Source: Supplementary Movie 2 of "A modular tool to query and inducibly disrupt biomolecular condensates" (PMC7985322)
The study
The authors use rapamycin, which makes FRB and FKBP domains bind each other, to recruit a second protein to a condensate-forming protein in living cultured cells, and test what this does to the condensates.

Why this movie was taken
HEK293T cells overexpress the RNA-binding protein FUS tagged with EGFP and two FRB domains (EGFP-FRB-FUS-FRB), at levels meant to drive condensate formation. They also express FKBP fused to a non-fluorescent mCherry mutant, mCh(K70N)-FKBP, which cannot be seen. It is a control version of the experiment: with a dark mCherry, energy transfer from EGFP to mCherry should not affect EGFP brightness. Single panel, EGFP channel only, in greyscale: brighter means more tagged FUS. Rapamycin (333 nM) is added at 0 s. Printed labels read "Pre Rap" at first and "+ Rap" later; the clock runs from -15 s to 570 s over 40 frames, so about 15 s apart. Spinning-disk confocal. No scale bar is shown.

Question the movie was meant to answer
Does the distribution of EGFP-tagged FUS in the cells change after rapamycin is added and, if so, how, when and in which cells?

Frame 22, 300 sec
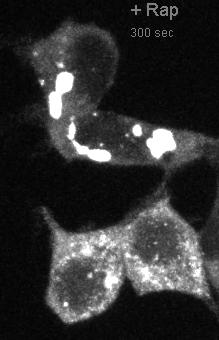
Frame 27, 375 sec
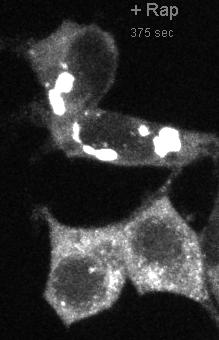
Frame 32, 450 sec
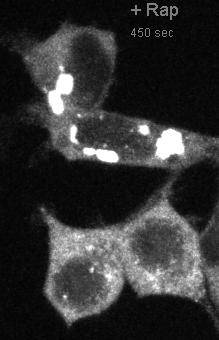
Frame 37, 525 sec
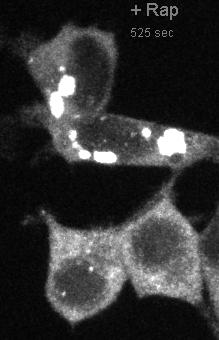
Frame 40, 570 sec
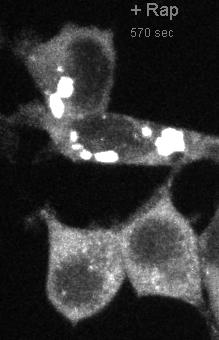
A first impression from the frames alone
Large bodies persist beside a dilute FUS pool dimmer than the pool in neighbours with almost no condensates left. Seen: late in the movie the lower cells have bright, nearly even cytoplasm with few puncta. The upper cells have dimmer cytoplasm but keep large saturated bodies, and the uppermost cell's pool has stopped rising by about 405 s. Established: if all cells shared one saturation concentration, a cell below its neighbour's dissolved level should not keep stable condensates. Inference: the cells probably have different effective thresholds (less FKBP partner per FUS in the upper cells, or different RNA), or the large bodies are kinetically trapped or partly solid. The plateau would fit exhaustion of free partner better than simply slow dissolution. Cell thickness could produce part of the brightness difference.

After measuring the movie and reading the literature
Big FUS droplets outlast a dimmer dissolved pool
After a drug forces a partner protein onto FUS, two cells with fine FUS specks dissolve them into an even haze, while two neighbours keep large FUS bodies although their dissolved FUS is somewhat dimmer; in one pair of cells in a sister movie, the visible partner level did not explain the difference.

What could not be tested comes first: no FRAP, no unclipped 3D totals, no long follow-up, and the partner is dark in the main movie. The cause is therefore inferred.

The pattern itself is real. Ten minutes after rapamycin, 2 of 2 lower cells have lost nearly all specks (saturated pixels 1600 to 5) and hold dissolved FUS at 132-170 display units. In 2 of 2 upper cells large bodies survive in cytosol of 93-112. The contrast is modest, 1.2-1.7 fold. The plateau is narrower than claimed: only the uppermost cell stalls (21.6 per 100 s, then 0.8 after 405 s); the middle cell still rises at 14-16.

It is less paradoxical than it looks. Dissolved signal includes partner-bound FUS, so a dissolved cell displays its total FUS, and a neighbour can hold bodies beside a lower pool without breaking any threshold. That follows from linkage theory, which the authors invoke. The first reader's inference that effective thresholds differ is reasonable but ordinary.

Movie 1 shows the partner and repeats the pattern in one cell (cytosol 35 against its dissolved neighbour's 54). Its single fine-speck cell has about four times the partner of the two large-body cells, which favours partner supply. Yet those two large-body cells have equal mean partner (34 and 33) and opposite outcomes: one goes from 45% of EGFP in bodies to none, the other from 63% to 49%. A further test measured partner per FUS in unclipped body pixels: 0.63-0.74 in survivors, 0.41-0.62 in dissolving bodies. In this one pair, poor partner loading does not explain survival. FRET, bleaching, clipping and a single plane qualify that.

I favour slow or incomplete release set by the body's own state, at about 50%. Against it: survivors do shrink (559 to 462 px after bleach scaling), small puncta fade more than large bodies in the same upper cells as plain size would predict, and published FRAP shows FUS condensates exchange.

The paper already reports 35-90% disruption and its correlation with the dense/dilute ratio (Fig. 1f; Supp. Fig. 1d). Supp. Fig. 1a is this field with the bodies surviving and the uppermost cell cropped out; Fig. 1b shows a neighbour's surviving, partner-loaded bodies at its edge. I found no comparison of pools between neighbours. Verdict: confirmed, partly in the source, a new instance of a known kind, with one matched pair worth following by FRAP and longer imaging.

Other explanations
1. Partner exhaustion / low FKBP per FUS: about 30% for the main movie. For: plateau in 1 of 2 upper cells; in Movie 1 the single fine-speck cell has about 4 times the mCh of the two large-body cells (143 against 34 and 33), with EGFP/mCh lower bounds 1.05 against 1.4-1.5; 40-48% of the survivor's in-plane mCh sits in its bodies. Against: no plateau in the other upper cell; equal mCh with opposite outcomes in 1 pair; partner loading of survivors not lower. Absolute stoichiometry and bound/free partner are unknown.
2. Only slow dissolution of bigger bodies that would finish: about 15%. For: within both upper cells small puncta lose a larger share of area than large bodies under the same partner supply; middle-cell pool still rises; Movie 1 survivors shrink. Against: similarly large bodies next door vanished by about 420 s; the uppermost pool stalls. The 10-minute movie cannot settle it.
3. Display, thickness or focus artefact: about 5%. For: minimum contrast only 1.2 fold, thickness unmeasured. Against: unclipped interior boxes keep the order, and persistence of bodies is plain.

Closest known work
Nearest: PMC7985322 (opened; source). Same: incomplete disruption in cells with a high dense/dilute ratio, including this field. Left as new: the between-neighbour pool comparison, the one-cell plateau, and the single Movie 1 pair whose partner loading does not predict outcome.
PMC8211317 (opened): ligand binding shifts the scaffold's dilute concentration; review/theory, not these cells.
PMC8289413 (opened): dilute levels not buffered in multicomponent condensates, cites Riback 2020; simulation.
PMC12642399 (opened; preprint): Kapβ2 raises the FUS saturation concentration, Kapβ2:cargo ratio sets outcome; purified proteins in passages read.
PMC8811844 (opened): kinetically trapped FUS LC condensates in vitro, cold-formed.
PMC10139993 (opened): FUS oligomers resist dissolving agents including Kapβ2; pulled-down oligomers, not large bodies.

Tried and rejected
Rejected: plateau in both upper cells (only 1 of 2); partner excluded from survivors (enriched); lower partner loading in survivors for the one testable pair; bleaching as cause of the uppermost plateau.
Not rejected: unequal total FUS, slow completion, partner shortage in the main movie.
Against my reading: Movie 1 survivors lose about 17% area after bleach scaling; small puncta within the same upper cells lose a larger share than large bodies, which size alone could explain; fine-speck cell in Movie 1 has far more partner; late upper/lower contrast as small as 1.2 fold.
Discarded: first Movie 1 boxes mixed cells after the stage shift, replaced by outlines; large lower-left polygon included nucleus. Searches found no paper comparing dilute pools of neighbouring cells during induced dissolution.

